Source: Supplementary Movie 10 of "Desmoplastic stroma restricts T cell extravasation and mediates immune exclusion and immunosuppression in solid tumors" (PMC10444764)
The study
The authors treat mouse pancreatic tumours with CAR T cells against FAP, a protein on a subset of tumour fibroblasts, or against mesothelin, a protein on the tumour cells, alone or in sequence, and test how stroma affects T cells.

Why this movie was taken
It belongs to the sequential-treatment experiment. Mice with subcutaneous 4662 pancreatic tumours received FAP-CAR T cells, then mesothelin-CAR T cells 4 days later. The caption gives day 7 after FAP-CAR T cells; the text counts days from the second dose, so the exact day is unsure. A fresh 500 µm tumour slice was filmed live by two-photon microscopy in a region classed as tumour nest (rich in tumour cells). From the text, red is tdTomato mesothelin-CAR T cells, green is GFP FAP-CAR T cells, blue/cyan is mCerulean tumour cells and magenta is anti-CD90.2, used to label stromal cells. Movies are maximum projections of 70–90 µm stacks (5 µm steps). There is one panel and no clock; the frame interval is not stated for this file. Scale bar 100 µm.

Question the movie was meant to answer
Where are the two kinds of T cell relative to tumour and stromal cells in this region, and do they move?

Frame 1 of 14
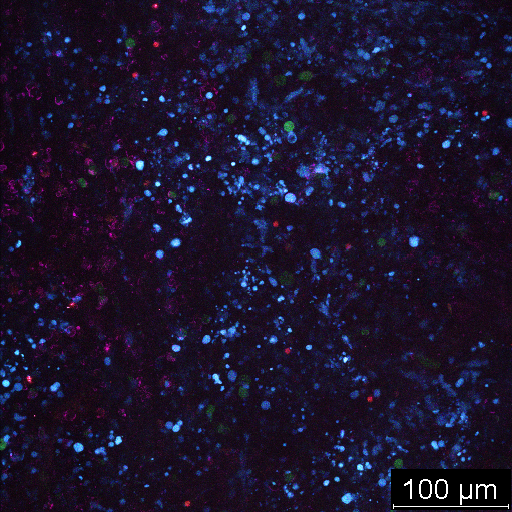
This tumour slice holds a three-way relationship. Carcinoma cells carry mesothelin, a subset of fibroblasts carries FAP, and those fibroblasts build and maintain matrix that, in many solid tumours, holds T cells at the margins of tumour nests. FAP-CAR T cells were given first to kill those fibroblasts. Mesothelin-CAR T cells followed, and they must crawl, touch tumour cells and deliver perforin and granzymes. The movie asks whether they get in and move.

At this moment both T-cell populations are already inside the nest. About a dozen compact tdTomato cells lie scattered singly, some close to mCerulean tumour cells, and the GFP cells are somewhat more numerous, larger and often dimmer, perhaps because they lie deeper. Most of both are round, which fits resting or arrested cells, but one frame cannot show motility. Because depth is projected, apparent neighbours may not touch.

The tumour cells do not form a continuous sheet: many are rounded, among clusters of fragments a few micrometres wide and gaps without label. That suggests cell death, probably from CAR T attack, though slicing damage or uneven reporter expression could contribute. CD90.2 outlines cells concentrated along one flank of the nest; since mouse T cells also carry CD90, some of these rings may be lymphocytes rather than stroma.

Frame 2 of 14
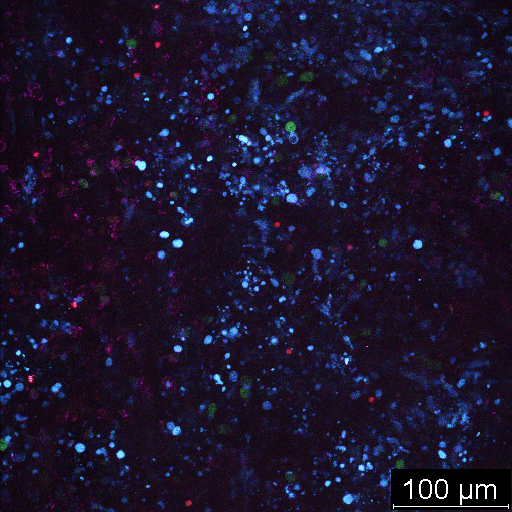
Neither CAR T population migrates over this interval. Followed against their neighbours, tdTomato and GFP cells shift by no more than about 1 µm, apart from a slight movement shared by the whole slice. One tdTomato cell on the CD90.2-rich flank abuts a tumour cell in projection, which would suit a probing contact, but neither cell visibly changes its place or breaks up. The frame interval is unknown, so slow crawling is not excluded.

The loose mCerulean cells are what moves. One rounded cell moves about 7 µm and nears a larger cell and a third one, making a trio. Lower in the nest, two more move about 11 µm each, one of them sliding off a neighbour that stays put, and a fourth shifts about 3 µm. All four go in roughly the same direction, the same way the slice itself shifts but further, while attached cells hold. That fits rounded tumour cells that have lost adhesion and settle in fluid-filled gaps as the tissue relaxes, better than independent crawling or carriage by separate phagocytes. The fragment clusters persist almost unchanged, and no tumour cell visibly breaks up beside a T cell, so killing is not seen here.

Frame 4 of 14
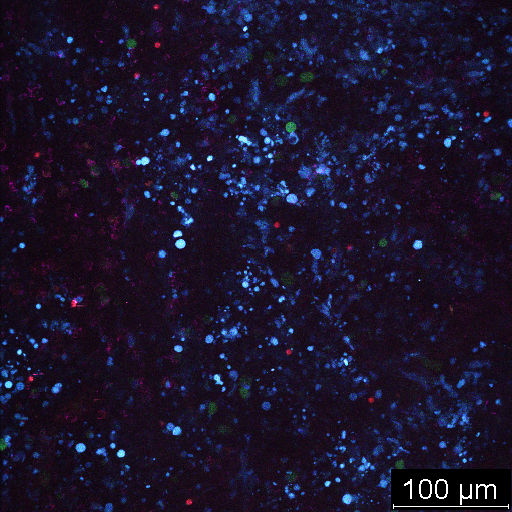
Both CAR T populations remain arrested while loose mCerulean cells keep shifting around them. The tdTomato and GFP cells hold their places relative to surrounding tumour cells, with no track of even one cell diameter. One tdTomato cell on the CD90.2-rich flank stays drawn out against its tumour-cell neighbour, and another there looks rounder, but scan streaks beside both make shape a weak guide to probing.

In the trio noted earlier, one rounded mCerulean cell moves about 11 µm, mostly in the first half of the interval, then stops against its larger neighbour, while the third cell stays put. Lower in the nest, a cell that had already slid off its neighbour moves a further 10 µm or so, then leaves view. A quick shift followed by rest, with no T cell visibly adjoining the trio, fits poorly attached, possibly dying cells drifting through tissue gaps until something stops them. Unlabelled phagocytes moving them remain possible. No tumour cell visibly fragments beside a T cell, so neither the drift nor the existing debris can be tied to a kill here.

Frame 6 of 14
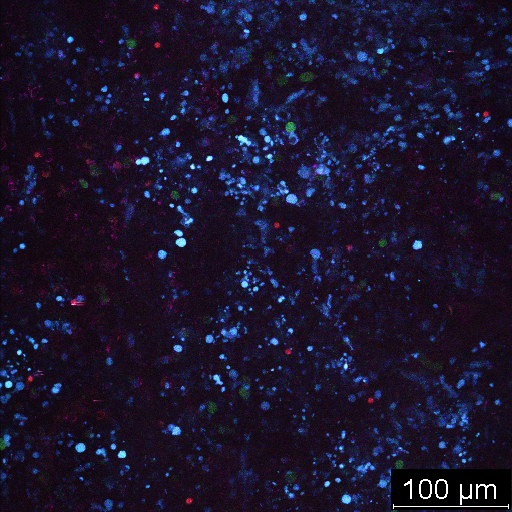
A rounded mCerulean-bearing body leaves a CD90.2-outlined site and travels through the nest while both CAR T populations stay arrested. Until now it lay, in projection, inside a CD90.2-labelled ring in the upper nest. It then moves about 7 µm in each of two successive steps, turning between them, and ends about 12 µm deeper into the nest and more oval, while the ring and its neighbours hold still. Unlike the earlier shift and stop, this repeated movement with a turn makes active transport more plausible, so my preference for simple drift now looks too strong. The body is only about 6–8 µm across, so it could be tumour debris inside an unlabelled phagocyte, though a loose cell rocking in fluid remains possible. Because the ring stays behind, the CD90.2-labelled cell is not what carries it.

A dim GFP cell in the middle of the nest vanishes within one frame, in the first half of the interval, while the tumour cells beside it are unchanged. Such an abrupt loss would fit a ruptured membrane releasing cytosolic GFP, or the cell slipping out of the imaged depth, better than gradual bleaching. The other tdTomato and GFP cells keep their places. One GFP cell still overlaps a ring-like mCerulean cell, which becomes more angular but neither collapses nor fragments, so apparent proximity brings no visible kill here.

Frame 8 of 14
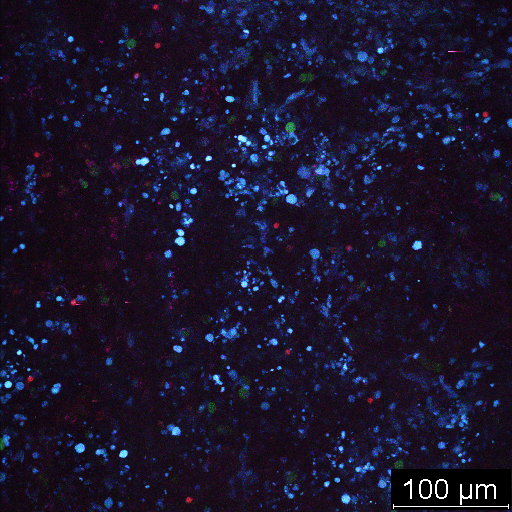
The tumour material stays loosely held and is still rearranging, while nearly all CAR T cells of both kinds remain arrested. The travelling mCerulean body near the CD90.2-outlined cells advances about 5 µm in the first half of the interval, then almost stops while its long axis turns. That fits either an unlabelled phagocyte repositioning cargo or a loose cell tumbling, so it does not settle the earlier question.

In the trio, the previously stationary third cell shifts about 5 µm towards its partners, then stops and looks smaller, through shrinkage or a change in depth. Just above, an elongated mCerulean strand resolves into separate compact bodies, probably a dying process retracting or breaking, or fragments sliding apart. The nearest obvious CAR T cell is a stationary GFP cell about 10 µm away from one of these bodies, so a kill is not shown.

A second dim GFP cell, in the upper nest, disappears within a single frame without reappearing nearby, while a brighter GFP cell beside it is unchanged. The abruptness argues against bleaching and leaves lysis or a change in depth. The tdTomato cell abutting a tumour cell on the CD90.2-rich flank becomes rounder, which may mean it has relaxed its grip, although scan streaks cross it and the tumour cell remains intact.

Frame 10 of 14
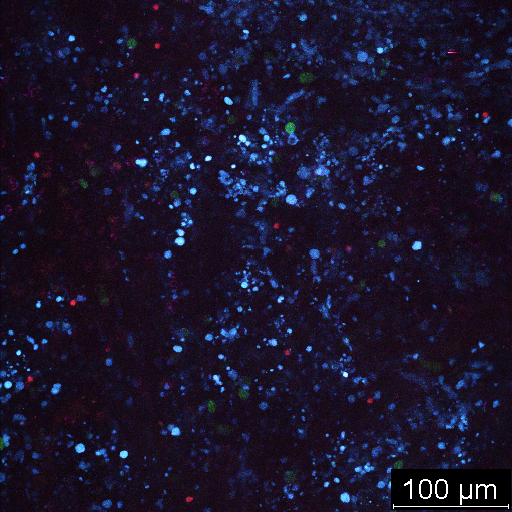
A tumour cell breaks up in the upper nest while both CAR T populations stay arrested. A round mCerulean cell about 7 µm wide, earlier smooth and stable, turns lumpy and spreads into several adjoining granules, which stay where the cell was. That fits the blebbing and fragmentation of a dying cell, though a change in depth could reveal some of the pieces. The nearest T cell is a dim, stationary GFP cell about 19 µm away centre to centre, and the nearest tdTomato cell is more than 50 µm off, so no attack is seen and any lethal hit would have come earlier.

Just above the trio, a second lumpy cluster loosens into distinct small bodies. One body already separated from it moves a further 4 µm or so and comes to lie against a stationary GFP cell in projection. Lower in the nest, a small, very bright mCerulean body slides about 6 µm out of its fragment cluster, about 30 µm from the nearest tdTomato cell. The travelling body near the CD90.2-outlined cells turns again but shifts only about 2 µm, closer to tumbling than to sustained transport.

A third dim GFP cell, on the CD90.2-rich flank, vanishes within one frame without a traceable path. Lysis or a change in depth would explain that better than dimming.

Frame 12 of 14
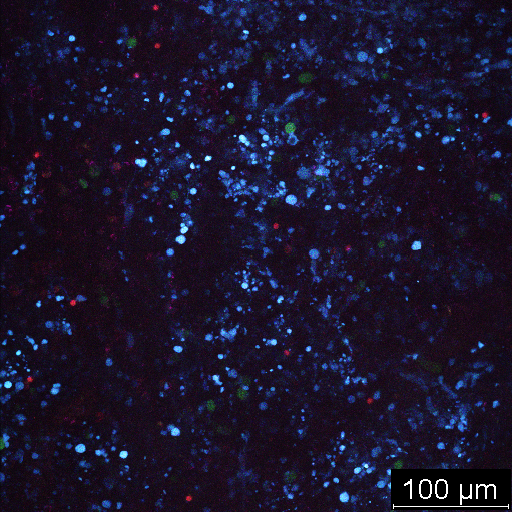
The CAR T cells of both kinds stay parked while a single piece of tumour material moves again, now in a new direction. The travelling mCerulean body jumps about 11 µm in the first half of the interval, roughly at right angles to its earlier inward course, so it does not return to the CD90.2-outlined site it left but ends about 20 µm from it. It then shifts only about 2–3 µm and looks rounder, probably because it has turned. This jump weakens my leaning toward tumbling in place. An unlabelled phagocyte carrying tumour debris is again plausible, but a loose body pushed about by fluid would also fit.

The trio begins to come apart: its middle member swings about 5 µm away from its larger neighbour towards the fragment cluster above, consistent with weak attachment. The tumour body that had lain against a GFP cell disappears late in the interval, by moving in depth, breaking up or being taken up; the GFP cell is unchanged and shows no mCerulean inside it. The pieces of the tumour cell that broke up remain as separate bodies. The small, very bright body in the lower nest slides another 3 µm and then dims, so it is mobile material rather than a fixed remnant. The GFP cell over the ring-like tumour cell remains there, and the ring stays intact, so neither migration nor killing is shown.

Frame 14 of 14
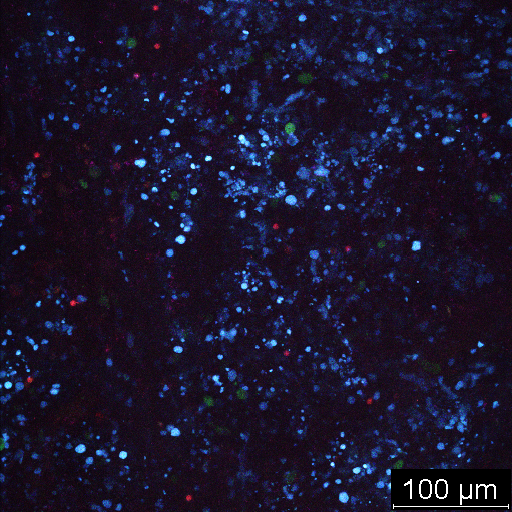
Most CAR T cells of both kinds end the movie where they began, inside the nest and arrested, but one of each has crept. A GFP cell in the lower nest moves about 5 µm in this interval, most of it in one early step, and has now travelled about 9 µm from its starting place, roughly its own diameter, while its neighbours stayed within 1 µm. A tdTomato cell at the lowest edge of the nest has crept steadily, about half a micrometre per frame, to about 6 µm from where it began. Both could be slow crawling or squirming, but neither searches the tissue as a patrolling T cell would.

The mCerulean tumour material is still changing. The middle body of the trio separates from its larger neighbour and then dims beside a small fragment that was already there, through break-up or a change in depth. To one side, a compact body that has been approaching the trio in short steps moves about 6 µm nearer, and bodies already present brighten, so these are not clear new deaths. The travelling body moves about 4 µm, then about 1–2 µm, turning as it goes, which favours passive rocking over sustained transport.

The ring-like cell beneath the GFP cell looks less hollow but persists. The nest is therefore accessible to both T-cell populations, with extensive tumour disruption, but this movie shows neither sustained patrol nor a kill that can be tied to a T cell.

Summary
In this system, FAP-CAR T cells target matrix-building fibroblasts, and mesothelin-CAR T cells must then reach and touch tumour cells to kill them. From frame 1, both populations are scattered singly through the nest, among rounded mCerulean tumour cells, fragments and label-free gaps. This suggests earlier tumour death, probably CAR T-mediated. Slicing damage could contribute, but the paper's slice of a nest with FAP-CAR T cells (Supplementary Movie 6) keeps a nearly continuous tumour sheet, so slicing alone is a poor explanation. Through frame 14, nearly all T cells hold their places. Three dim GFP cells vanish, each within one frame (by frames 5, 7 and 9). One GFP cell creeps about 9 µm and one tdTomato cell about 6 µm over the whole movie.

The tumour material is what moves. Several loose cells shift together in the first interval, and three form a trio by frame 4 that separates again by frames 12–14. One round tumour cell in the upper nest breaks into granules by frames 9–10, about 19 µm from the nearest GFP cell. Another body leaves a CD90.2-outlined site, travels inward by frames 6–8 and jumps at right angles by frame 12. These changes fit poorly attached, dying material, but no tumour cell is seen dying against a T cell. Without a clock, rates are unknown.

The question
The movie answers this partly. Position is clearest in frame 1: tdTomato and GFP cells both lie within the tumour-rich region, some projected close to tumour cells, and a few of each along the CD90.2-rich flank. Projection through 70–90 µm prevents proof of contact, and CD90.2 may also mark lymphocytes. Its signal weakens by frame 4 and is faint by frame 14, so later stromal relationships are poorly shown.

Neither population patrols: of 13 bright tdTomato cells followed from frame 1 to 14, eleven stay within 2 µm, one moves about 3 µm with its outline blurred by streaks, and one creeps about 6 µm. The clearest GFP cells also stay nearly in place, apart from the 9 µm creeper. In human tumour slices, CD8 T cells inside tumour islets crawled at a median of about 5 µm per minute [PMC4600956]; the unknown frame interval prevents a direct comparison, and movement in depth remains possible. The movie does not show how the cells entered, or whether fibroblast depletion helped. In a mouse breast-cancer model, FAP-CAR T cells given first did open tumours to mesothelin-CAR T cells [PMC10213512].

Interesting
1. The bright tdTomato cells are only about 5 µm across, whereas many GFP cells reach 7–10 µm. The mesothelin-CAR T cells could be shrunken or dying, or the GFP cells could be activated blasts or autofluorescent macrophages. The size difference is fairly certain, the cause is not. Viability dye, CD3, F4/80 and activation markers would test it.

2. Three dim GFP cells disappear one at a time, each within one frame, while other GFP cells hold steady. Membrane rupture with loss of cytosolic GFP would look like this, and so would a deep cell slipping below the stack. The abruptness is fairly certain and argues against bleaching. A membrane-impermeant DNA dye and a deeper stack would separate the two.

3. CD90.2 outlines fade smoothly, losing about half their signal by frame 4, while tdTomato cells lose only about 15% by frame 14. Bleaching is most likely, since two-photon imaging bleached dye-labelled antibody within minutes in other tumour slices [PMC4600956]; antibody loss or internalisation is possible, and stromal death less likely. Re-staining afterwards, or comparing an unscanned region, would separate these.

4. One 6–8 µm mCerulean body moves out of a CD90.2-outlined ring, turns, then jumps sideways, while its neighbours stay still. It could be debris inside an unlabelled phagocyte or a loose body rocking in fluid. The movement is fairly certain, the mechanism open. Macrophage and dendritic-cell labels, faster volumetric imaging, and cytochalasin treatment with perfusion held constant would help.

